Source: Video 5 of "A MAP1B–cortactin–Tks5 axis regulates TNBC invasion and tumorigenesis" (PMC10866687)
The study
The authors work with human triple-negative breast cancer cells and study the cytoskeleton-binding protein MAP1B and the scaffold protein Tks5. Tks5 was already known for its role in invadopodia, actin-rich protrusions of the cell membrane that degrade extracellular matrix.

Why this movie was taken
It is part of the description of where Tks5 is found in living cells. The cells are MDA-MB-231 stably expressing GFP-Tks5 (green, the only marker), with no knockdown or drug treatment stated. They were plated on gelatin- or fibronectin-coated glass-bottom dishes for 3-7 h and imaged on a laser-scanning confocal microscope (60x objective). Single panel, 92 by 92 pixels, showing part of a cell; one frame per second for 120 s, played at 15 fps. No clock, labels or scale bar are visible in the two frames seen, and the pixel size is not given. No second marker identifies other structures.

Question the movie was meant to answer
How is the GFP-Tks5 signal distributed in this region of the cell, and does that distribution change over two minutes?

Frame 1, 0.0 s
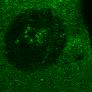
This is part of an invasive breast cancer cell settled on matrix, with Tks5 both spread through its cytoplasm and concentrated at a few small sites. Tks5 is a large scaffold: its PX domain binds phosphoinositides, and its five SH3 domains hold partners. In other work, Src-phosphorylated Tks5 anchors at PI(3,4)P2-rich ventral membrane and, with Nck, N-WASP and cortactin, stabilises the actin core of an invadopodium, where the protease MT1-MMP then gathers.

GFP-Tks5 fills the cytoplasm unevenly up to the cell margin but is largely absent from a large oval, most likely the nucleus, which a scaffold this size would not enter by diffusion. About ten puncta cluster within that oval's outline. They are probably invadopodia or their precursors on the ventral membrane beneath the nucleus, a common location, where the dim background makes them stand out; vesicles are an alternative, and without actin or matrix-degradation signals neither can be confirmed. A few faint short streaks in the cytoplasm could be Tks5 along cytoskeletal filaments, but they are near the noise.

The next two minutes test whether the puncta stay anchored, as invadopodia lasting many minutes should, or travel, as vesicles would, and whether the cytoplasmic pool is freely diffusing or structured.

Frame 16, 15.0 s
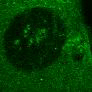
The Tks5 puncta hold their places for these 15 s, which favours anchored assemblies over travelling vesicles. The cluster within the nuclear outline keeps its arrangement, and the solitary punctum in the cytoplasm below the nucleus also stays put. Motor-driven vesicles commonly move at around 1 µm/s, so several should have left their starting points by now. Tethered or stalled vesicles remain possible, and 15 s is short beside an invadopodium's lifetime. The solitary punctum gains contrast by about two-thirds, but the whole region brightens by roughly a tenth at the same time, so a small change in focus or signal level may contribute and this is not clear evidence of Tks5 assembly.

Tks5 also marks a thin, straight line that crosses the nuclear outline near the Tks5-rich cytoplasm, clear from about 10 s and fixed in place. The faint streaks are therefore more than noise. In another movie of these cells GFP-Tks5 closely follows fluorescent tubulin, so a microtubule or bundle running under or over the nucleus is probable.

Because this optical section cuts a dark nucleus, Tks5 in nuclear-envelope folds or inside the nucleus also remains an alternative to the ventral-membrane sites I favoured. The small dark gap in the cytoplasm persists, probably an organelle or vacuole that excludes Tks5.

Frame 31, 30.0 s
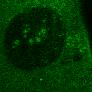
Tks5 stays anchored at the same sites, now for 30 s. The cluster within the nuclear outline keeps its arrangement, as does the solitary punctum in the cytoplasm below, which further weakens directed vesicle transport; tethered vesicles and nuclear-associated structures remain possible.

One site is new. At the top of the cluster, toward the upper nuclear edge, a punctum that was barely detectable at 15 s roughly doubles in contrast by 30 s without moving. The surrounding cytoplasm dims slightly over the same seconds, so general brightening does not explain it. Tks5 may be gathering there, or the structure may be entering the optical section. A punctum on the far side of the cluster meanwhile weakens by about a quarter, so individual sites probably gain and lose signal independently.

The Tks5-rich patch beside the nucleus dims by about 15%, but the cytoplasm elsewhere loses about 10%, so most of this is a field-wide change in focus or signal level and not Tks5 release. Within the patch, one grain next to the dark gap recurs in place, yet some other cytoplasmic grains persist nearly as long, so a retained assembly there is only a guess.

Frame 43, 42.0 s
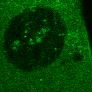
Tks5 keeps its anchored pattern through 42 s: the main cluster within the nuclear outline and the lone punctum below it hold position. The punctum that appeared at the top of the cluster is now as well established as its neighbours. A pair just inside the nuclear edge and a single spot below it also recur in place. Bound scaffold that turns over in place could produce this stability: at invadopodia of melanoma cells, Tks5 recovers from bleaching with a half-time of about 6 s (PMC10006204). Intensity alone cannot show such exchange here. The small far-side puncta that hold their places are not equally stable in brightness; the strongest of them is beginning to weaken.

The cytoplasmic pool brightens by about a quarter from 30 to 42 s, including beside the nucleus, which argues against progressive bleaching as the cause of the earlier dimming there. So broad a rise is unlikely to be new protein. In the wider view of this cell the body brightens while the thin front hardly changes, so the optical section is probably rising from near the ventral surface into thicker cytoplasm. The grain beside the dark gap is now hard to separate from its surroundings.

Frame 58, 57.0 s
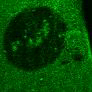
Different Tks5 structures now behave differently. Several compact puncta stay in place: the one at the top of the cluster, the inner member of the pair near the nuclear edge, the spot below it and the lone cytoplasmic one. On the far side of the cluster, however, only one small punctum keeps its strength; its neighbours lose up to about half of their contrast even as the cytoplasm brightens, through Tks5 release or because the optical section leaves them behind. The larger, looser patches change shape. From about 50 s the upper patch lengthens over several seconds into a band, and with the patches below it forms a broken arc, while the patch farthest across the nucleus spreads and shifts toward the nuclear edge. My earlier statement that the whole cluster keeps its arrangement therefore no longer holds.

Tks5 on remodelling membrane or actin could produce this, as could cytoplasm in a shifting nuclear fold. Nothing here shows new invadopodia forming.

Beside the nucleus, Tks5-rich cytoplasm forms a brighter, rounded domain, the nearby cell margin brightens, and a second dark gap sharpens. In the wider view the cell body keeps brightening while its thin front begins to dim, so a rising optical section probably contributes to all of these changes, including the arc.

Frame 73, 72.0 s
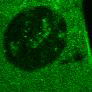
The two Tks5 populations separate further. The loose signal within the nuclear outline narrows into a thinner, more continuous arc, and its lower part draws away from two compact puncta that stay where they were and now stand out. The top punctum also holds position and brightens, but of the small puncta on the far side only one remains distinct, and the loose patch beyond it has moved closer to the nuclear edge. Some compact Tks5 is therefore probably held at fixed sites, while the loose Tks5 may be thin cytoplasm or membrane in contact with, or folded into, the nucleus.

The optical section is also still changing: cytoplasm brightens by about a fifth, and in the wider view the thin cell front dims while the body brightens, as expected if the section climbs through the cell. A structure cut at successive heights could seem to shift and thin, so the arc need not be moving in the plane, and the stronger inner signals may lie above the ventral membrane.

Beside the nucleus, the rounded cytoplasmic domain first concentrates along its upper rim, briefly continuous with signal reaching inside the nuclear edge, then evens out by about 67–72 s. Tks5 stays enriched along the cell margin, perhaps in a cortical fold. The lone cytoplasmic punctum remains in place and stands out less, mainly because the cytoplasm around it is brighter.

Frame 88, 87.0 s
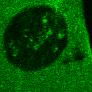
The loose Tks5 within the nuclear outline breaks up again, while several compact sites remain. The arc thins just below its top punctum from about 80 s, and by 87 s it is a rounded top punctum, a separate middle patch and a lower patch joined by faint grains. The continuous arc I described at 72 s was therefore a passing configuration, not a stable structure. The patch farthest across the nucleus also disperses, losing more than half of its signal. Cytoplasmic brightness has now levelled off, so the rise of the optical section has slowed and explains this break-up less well than it might have explained the arc. Thin cytoplasm or membrane reshaping around the nucleus is probable.

The inner member of the pair near the nuclear edge becomes a broad, bright spot, perhaps as Tks5 gathers there. Both puncta left standing beside the arc persist in place, the upper one more weakly. The lone cytoplasmic punctum fades to about the level of the grain after holding its place until now; a site on the ventral surface would fade this way once the optical section had climbed past it, though release of Tks5 is also possible.

Along the cell margin, the narrow Tks5-rich line spreads slightly into a broader band, consistent with a cortical fold relaxing or tilting rather than a lasting assembly.

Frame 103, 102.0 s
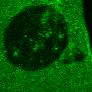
The Tks5 site at the top of the cluster loses its compact form. It is still rounded at 92 s, lengthens toward the upper nuclear edge from about 94 s, and by 102 s is a dim, diffuse streak. I had counted this site among the anchored puncta, but it now behaves like the deformable Tks5 signal. The brightness of the cytoplasm and the cell front hardly changes over these seconds, so a focus shift is a weak explanation. Cytoplasm or membrane shifting in a nuclear groove or against the nuclear surface would probably explain the stretching; disassembly could also dim it.

Elsewhere Tks5 sites keep their places but not their strength. The middle patch and the site near the nuclear edge each lose about a quarter of their contrast, while the spot below that edge holds. Both puncta beside the former arc remain detectable in place. On the far side, scattered signal settles into one compact patch from about 97 s, closer to the nuclear edge than the patch that dispersed there earlier. Loose Tks5 can therefore come apart and gather again at a shifted site, perhaps as local recruitment or as cytoplasm pooling in a fold, though too briefly to call invadopodium assembly.

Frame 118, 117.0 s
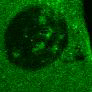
Loose Tks5 gathers again within the nuclear outline. The streak at the top fades through about 112 s, then a rounded patch reappears at its inner end by 117 s, so the disassembly I considered at 102 s is less likely than reversible reshaping. The middle patch brightens and extends into a short crescent from about 110 s, while the lower patch fills into a broad band. The spot below the nuclear edge also broadens, but the site near that edge dims and the far-side patch loosens. Opposite changes at nearby sites argue against uniform focus drift, though tilt could contribute. Cytoplasm or membrane shifting in nuclear grooves or beneath the nucleus remains the likeliest cause; local Tks5 recruitment is possible.

The two small puncta beside the former arc keep their places, so they remain the best candidates for anchored Tks5, without proving invadopodia.

Beside the nucleus, a bright Tks5 focus appears from about 112 s and the second dark gap partly fills, consistent with local cytoplasmic or organelle rearrangement.

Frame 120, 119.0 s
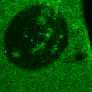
Tks5 ends the movie in much the same arrangement as 2 s earlier. The site near the nuclear edge is compact again by 118–119 s and regains some of its signal, but it stays weaker than it was at 102 s, so the dimming I reported is only partly reversed and not mere flicker. The two puncta beside the former arc stay in place. The top patch remains, and the middle crescent looks more broken, too briefly to call disassembly. Beside the nucleus, the bright focus appears as several small spots in the same area, which fits a loose cytoplasmic cluster better than one stable assembly.

Over two minutes, Tks5 shows a broad cytoplasmic pool largely excluded from the nucleus, a few compact sites that keep their positions, and looser patches that reshape over seconds to tens of seconds. The compact sites probably reflect anchored scaffold, and the patches deforming cytoplasm or membrane. The optical section probably rose through the cell in the middle of the movie, which complicates the earlier changes; it was steadier afterwards, while the patches still reshaped. Without actin, membrane or matrix-degradation markers, none of these structures can be identified as invadopodia.

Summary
Tks5 is a scaffold that binds membrane phosphoinositides and actin regulators, so a cell can hold it both as a cytoplasmic pool and at local assemblies. Here a broad cytoplasmic pool, largely excluded from the probable nucleus, persists for all 119 s, and a faint filament-like line of Tks5 crosses the nuclear outline in the first minute. Within that outline, two kinds of Tks5 structure separate. A few compact sites, including the two beside the later arc, one at the far nuclear edge and two toward the near edge, recur in place from 0 to 119 s, though their brightness changes. Other compact puncta fade: a far-side group from about 25 to 60 s and the lone cytoplasmic one by 87 s. Looser patches deform: they lengthen from about 50 s, form an arc by 72 s, break up by 87 s, stretch toward the upper nuclear edge by 102 s, and regather by 117 s.

The cytoplasm brightens by about 70% between 36 and 75 s. The wider movie of the same cell shows the body brightening while its thin front dims by more than half, so the optical section probably rose from near the ventral surface into the cell body. From about 90 s focus appears steady while the patches still reshape. Anchored scaffold among moving cytoplasm or membrane is probable.

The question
Partly answered. GFP-Tks5 is distributed as a grainy cytoplasmic pool, enrichment along part of the cell margin, faint filaments, and puncta and patches within the nuclear outline. The overall layout lasts two minutes, but local distribution changes: loose patches alter their shape and position, and some compact sites fade or strengthen. Another movie of these cells shows GFP-Tks5 following tubulin, so the filaments are probably microtubules. Long-range vesicle transport is not evident, although faint moving vesicles could be missed in the grain. The movie cannot show whether the puncta and patches are invadopodia, condensates, tethered vesicles or nuclear folds. The probable change of focal height makes brightness before about 90 s unreliable as a measure of recruitment or loss.

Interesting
1. Loose Tks5 patches move outward while compact puncta stay put (30, 72, 119 s). The far-side patch shifts steadily by about a fifth of the nuclear diameter. Some of this shift comes after focus has steadied, so refocusing through a curved nucleus is unlikely to explain all of it. The nucleus may be pressing down and squeezing thin cytoplasm aside, or membrane folds may be sliding over it; the cause is uncertain. Fast z-stacks with nuclear and membrane markers would test this.

2. Loose patches join into an arc, split and regather within tens of seconds. The joining coincides with the focal rise, but the later stretching and regathering do not. Liquid-like Tks5 assemblies are possible, but confidence is low because deforming cytoplasm looks similar. Photobleaching recovery, alongside an inert fluorescent protein showing cytoplasmic volume, would separate them.

3. The focal rise may sort Tks5 sites by height. The lone cytoplasmic punctum and the far-side group fade as the section climbs, as ventral sites should, while the top, middle and edge sites strengthen and may lie higher, in nuclear grooves or inside the nucleus. My notes treated all compact sites as probably ventral. Confidence is moderate, because real loss or gain of Tks5 would look the same. TIRF with actin and cortactin markers, z-stacks, longer imaging on fluorescent gelatin, and a Tks5 PX-domain mutant would test it.

